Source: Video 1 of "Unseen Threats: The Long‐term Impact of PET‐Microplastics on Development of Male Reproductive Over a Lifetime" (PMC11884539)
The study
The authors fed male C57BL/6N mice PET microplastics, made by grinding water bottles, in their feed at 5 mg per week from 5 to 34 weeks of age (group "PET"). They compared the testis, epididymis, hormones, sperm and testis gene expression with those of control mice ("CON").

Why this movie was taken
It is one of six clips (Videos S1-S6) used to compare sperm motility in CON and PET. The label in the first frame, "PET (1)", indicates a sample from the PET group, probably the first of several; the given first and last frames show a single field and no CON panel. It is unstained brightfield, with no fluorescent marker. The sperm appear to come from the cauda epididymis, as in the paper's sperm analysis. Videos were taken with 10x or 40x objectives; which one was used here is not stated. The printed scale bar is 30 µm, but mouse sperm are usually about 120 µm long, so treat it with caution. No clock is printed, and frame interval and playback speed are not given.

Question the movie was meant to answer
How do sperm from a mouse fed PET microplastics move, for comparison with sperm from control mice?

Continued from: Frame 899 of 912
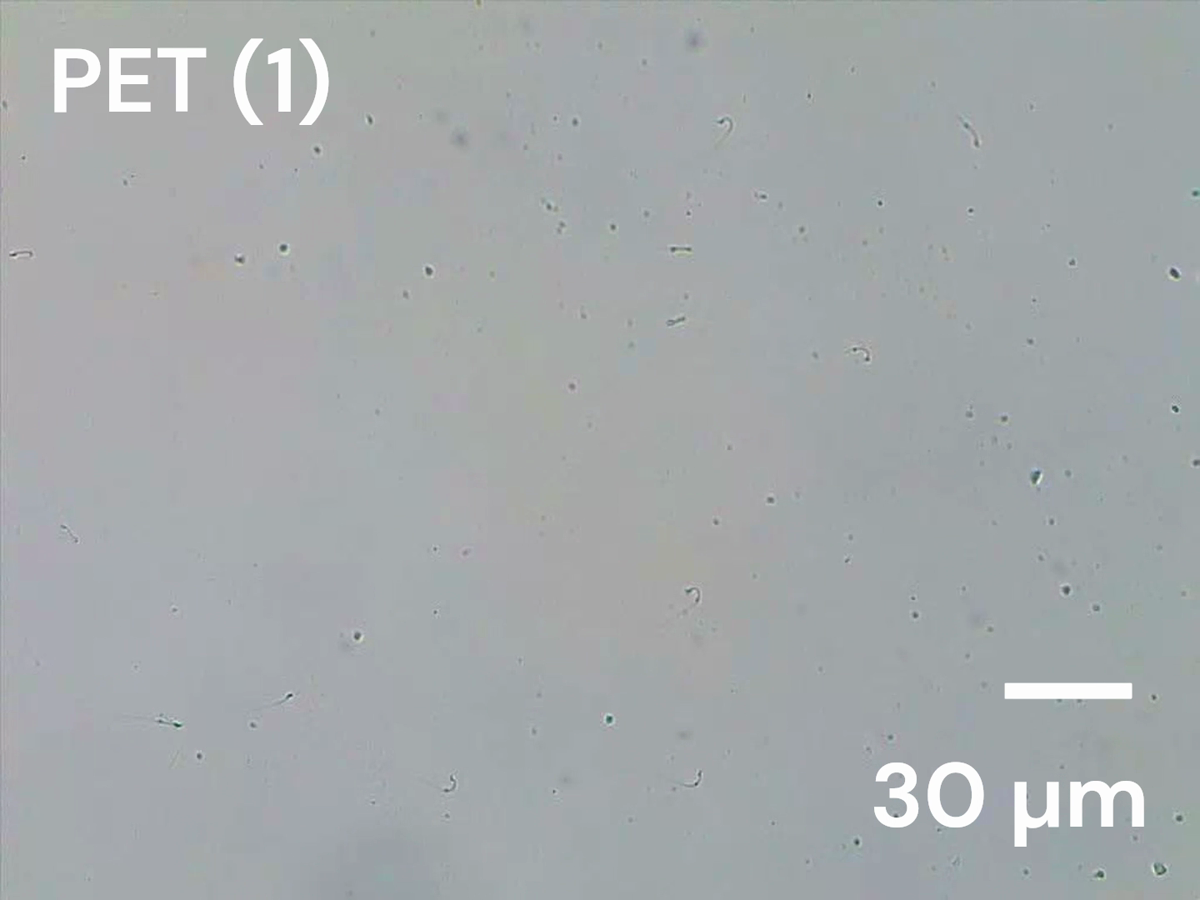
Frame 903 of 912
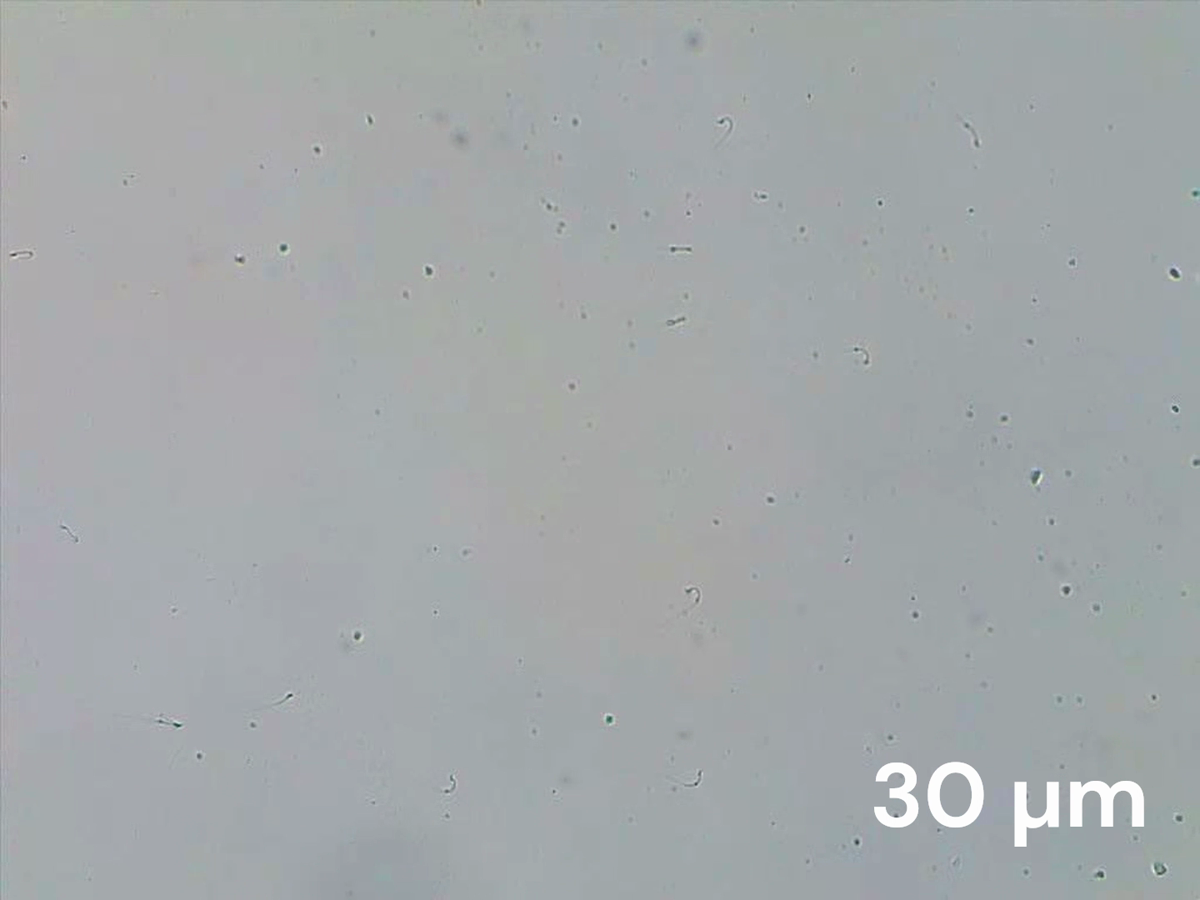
The sperm right of centre makes only a small further bend in these four frames. Its hook deepens as the lower dark body, the head, swings slightly down, while the upper one at the rear of the midpiece stays almost in place. The steadier end has therefore changed: in the preceding bend the head moved less and the rear body swung. That alternation argues against one fixed anchor and fits a cell pivoting around different parts of itself as it bends. The modest change probably catches the flagellum near a turning point of its beat, where it slows before reversing, rather than losing ATP.

The low hooked cell keeps its J and the sperm near the top its hook, with no clear new bend in either. The left-hand sperm, rods, edge hook, looped and L-shaped sperm do not visibly move.

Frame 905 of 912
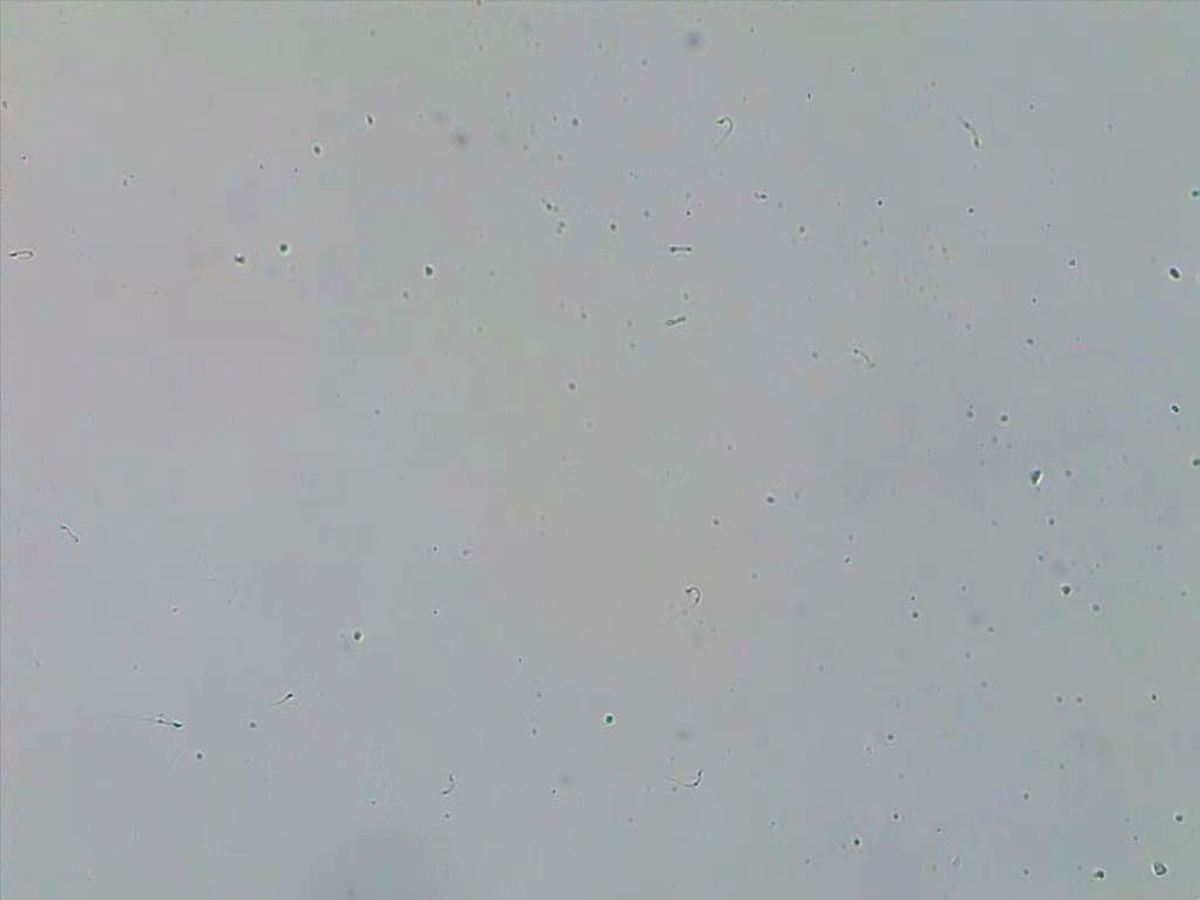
The sperm right of centre reverses its bend. In two frames its hook opens into a tilted, nearly straight rod, and the head swings outward while the rear body at the other end barely moves. That rapid recovery fits the previous note's suggestion that the small change seen there was a pause near the turning point of the beat. Dynein sliding on the opposite side of the axoneme, helped by elastic recoil of the stiff midpiece, probably drives the straightening. Drag on the long tail behind it could hold the rear body back during so quick a stroke, so no attachment to the glass is needed.

The low hooked cell also loosens, its J becoming a shallower, slanted curve at the same site, so its axoneme is still active. The sperm near the top keeps its hook. The left-hand sperm, rods, edge hook, looped and L-shaped sperm do not visibly move.

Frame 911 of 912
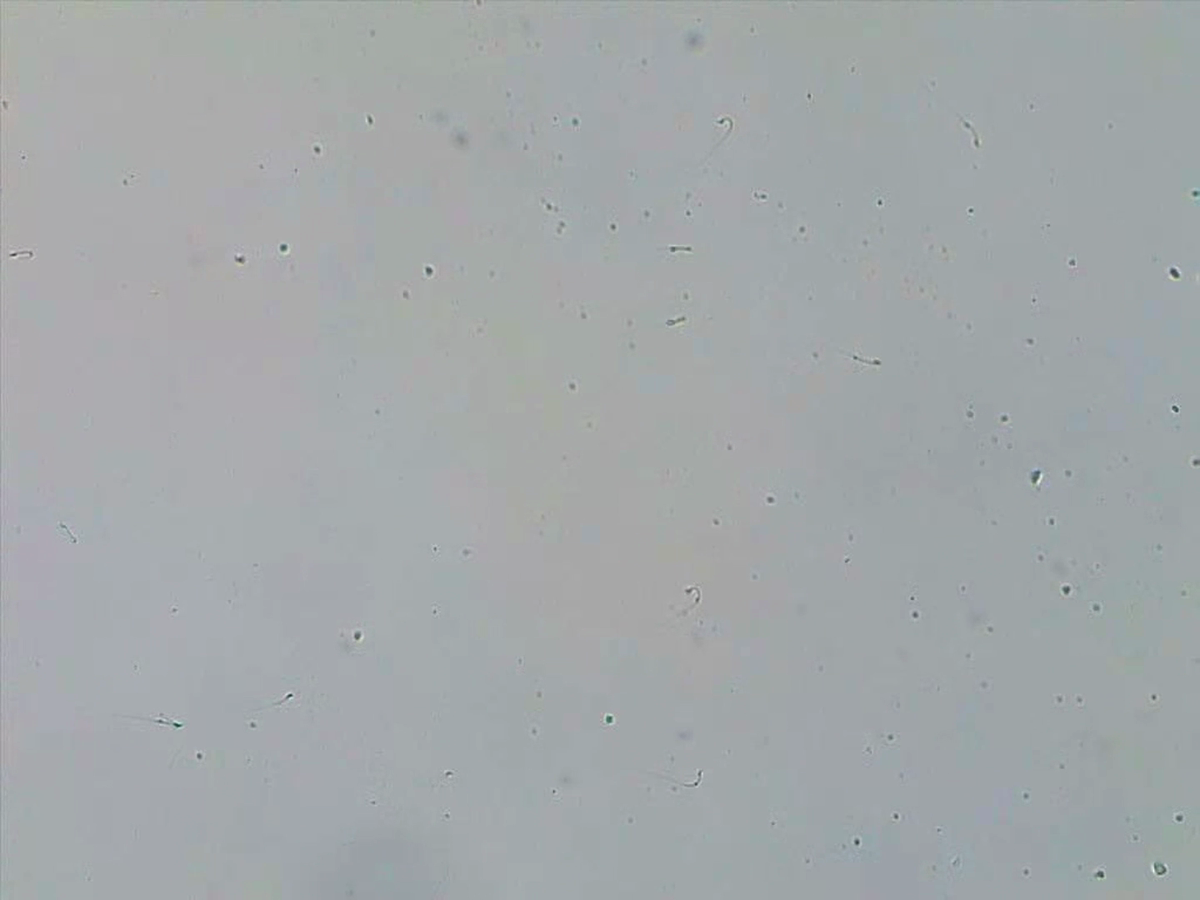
The sperm right of centre carries its recovery stroke through: its tilted rod turns steadily toward horizontal as the head moves outward and up while the rear body sinks by a similar amount. Dynein and recoil are therefore rotating the whole midpiece region rather than swinging it about one held end. A thin tail leaves the rear body, confirming that the other end is the head and that it points along the path this cell has crept. Since the first frame it has gone a little over two rod lengths, several times farther than the debris beside it, so it is a weak head-first swimmer, not a permanently tethered cell.

The low hooked cell straightens into a slanted streak with a trailing tail, then shrinks to a small dark body at its upper end, probably as the flagellum swings out of focus; its head end is still where it began. The other sperm hold their postures. The clip thus nears its end with most sperm still, two bending in place, one creeping and one having already swum out, which without controls cannot be attributed to PET.

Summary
Each sperm bends its flagellum when dynein, fuelled by ATP, slides axonemal microtubules, but bending yields swimming only if the waves are coordinated and the cell is free. Of about 13 recognisable sperm, four beat repeatedly. One near the top swims head first, bending alternately to each side, and leaves over the upper edge between frames 391 and 456 after three to four head-plus-midpiece lengths. The cell right of centre cycles through hook, rod and oppositely opening cup and creeps about two rod lengths by frame 911. The hooked cells near the top and bottom bend around head ends that stay put, as tethered sperm would. A bottom sperm sweeps into an L around frames 329–361, then holds it. The rods, edge hook and looped cell stay fixed, and the left-hand sperm drifts.

Full bend cycles take roughly 45–60 frames in the swimmer, the creeping cell and the low cell. If the file plays in real time at 25–30 frames per second, that is about half a beat per second, below the 2–3 Hz of resting and 7–9 Hz of bicarbonate-stimulated mouse sperm [PMC2991337]; the true frame interval is unknown.

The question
In this field, sperm from the PET-group sample are mostly immobile or bend with little travel: one swims slowly (frames 1–456), one creeps (frames 1–911), and none crosses the field fast. In the companion control clips, sperm are denser and many swim hundreds of micrometres, if a head plus midpiece is about 29 µm [PMC4277342]; two tracks cover seven to eight head-plus-midpiece lengths in 200–330 frames, several times faster per frame than the swimmer here. The other PET clips also show slow swimmers and tethered cells.

This supports weaker motility in the PET samples, but not a measured effect. The three control clips are the same recording under different labels, so only one control field is available, and this clip shows few cells. Unknown timing and a scale label about fourfold too small prevent true speeds, and still cells may be dead, stuck or dormant.

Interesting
1. Several sperm show a second dark body at the end of a short rod, probably a retained cytoplasmic droplet; the creeping cell bends sharply between its two bodies. Droplets are normally tiny in cauda sperm and later shed [PMC9941515], so visible ones could mean incomplete epididymal maturation or volume regulation. Confidence is moderate. Phase contrast, mitochondrial staining and blinded counts in both groups would test it.

2. The creeping cell and the swimmer bend both ways with cycles of similar length, yet the swimmer gains about twice as much per cycle. Poor travel is therefore unlikely to be simple ATP exhaustion; waveform shape or intermittent sticking could explain it. Confidence is moderate for the difference, low for the cause. High-speed imaging in non-stick chambers, with calcium imaging and ATP assays, could separate them.

3. Some particles and the left-hand sperm slide steadily one way, most debris shifts slightly the opposite way as a group, and stuck sperm do not move, suggesting flow and slipping glass at different depths. Passive transport could be mistaken for motility. Confidence is high for the motions, moderate for the cause. Tracking beads by depth, alongside viability-stained and killed sperm, would distinguish swimming, drift and death.

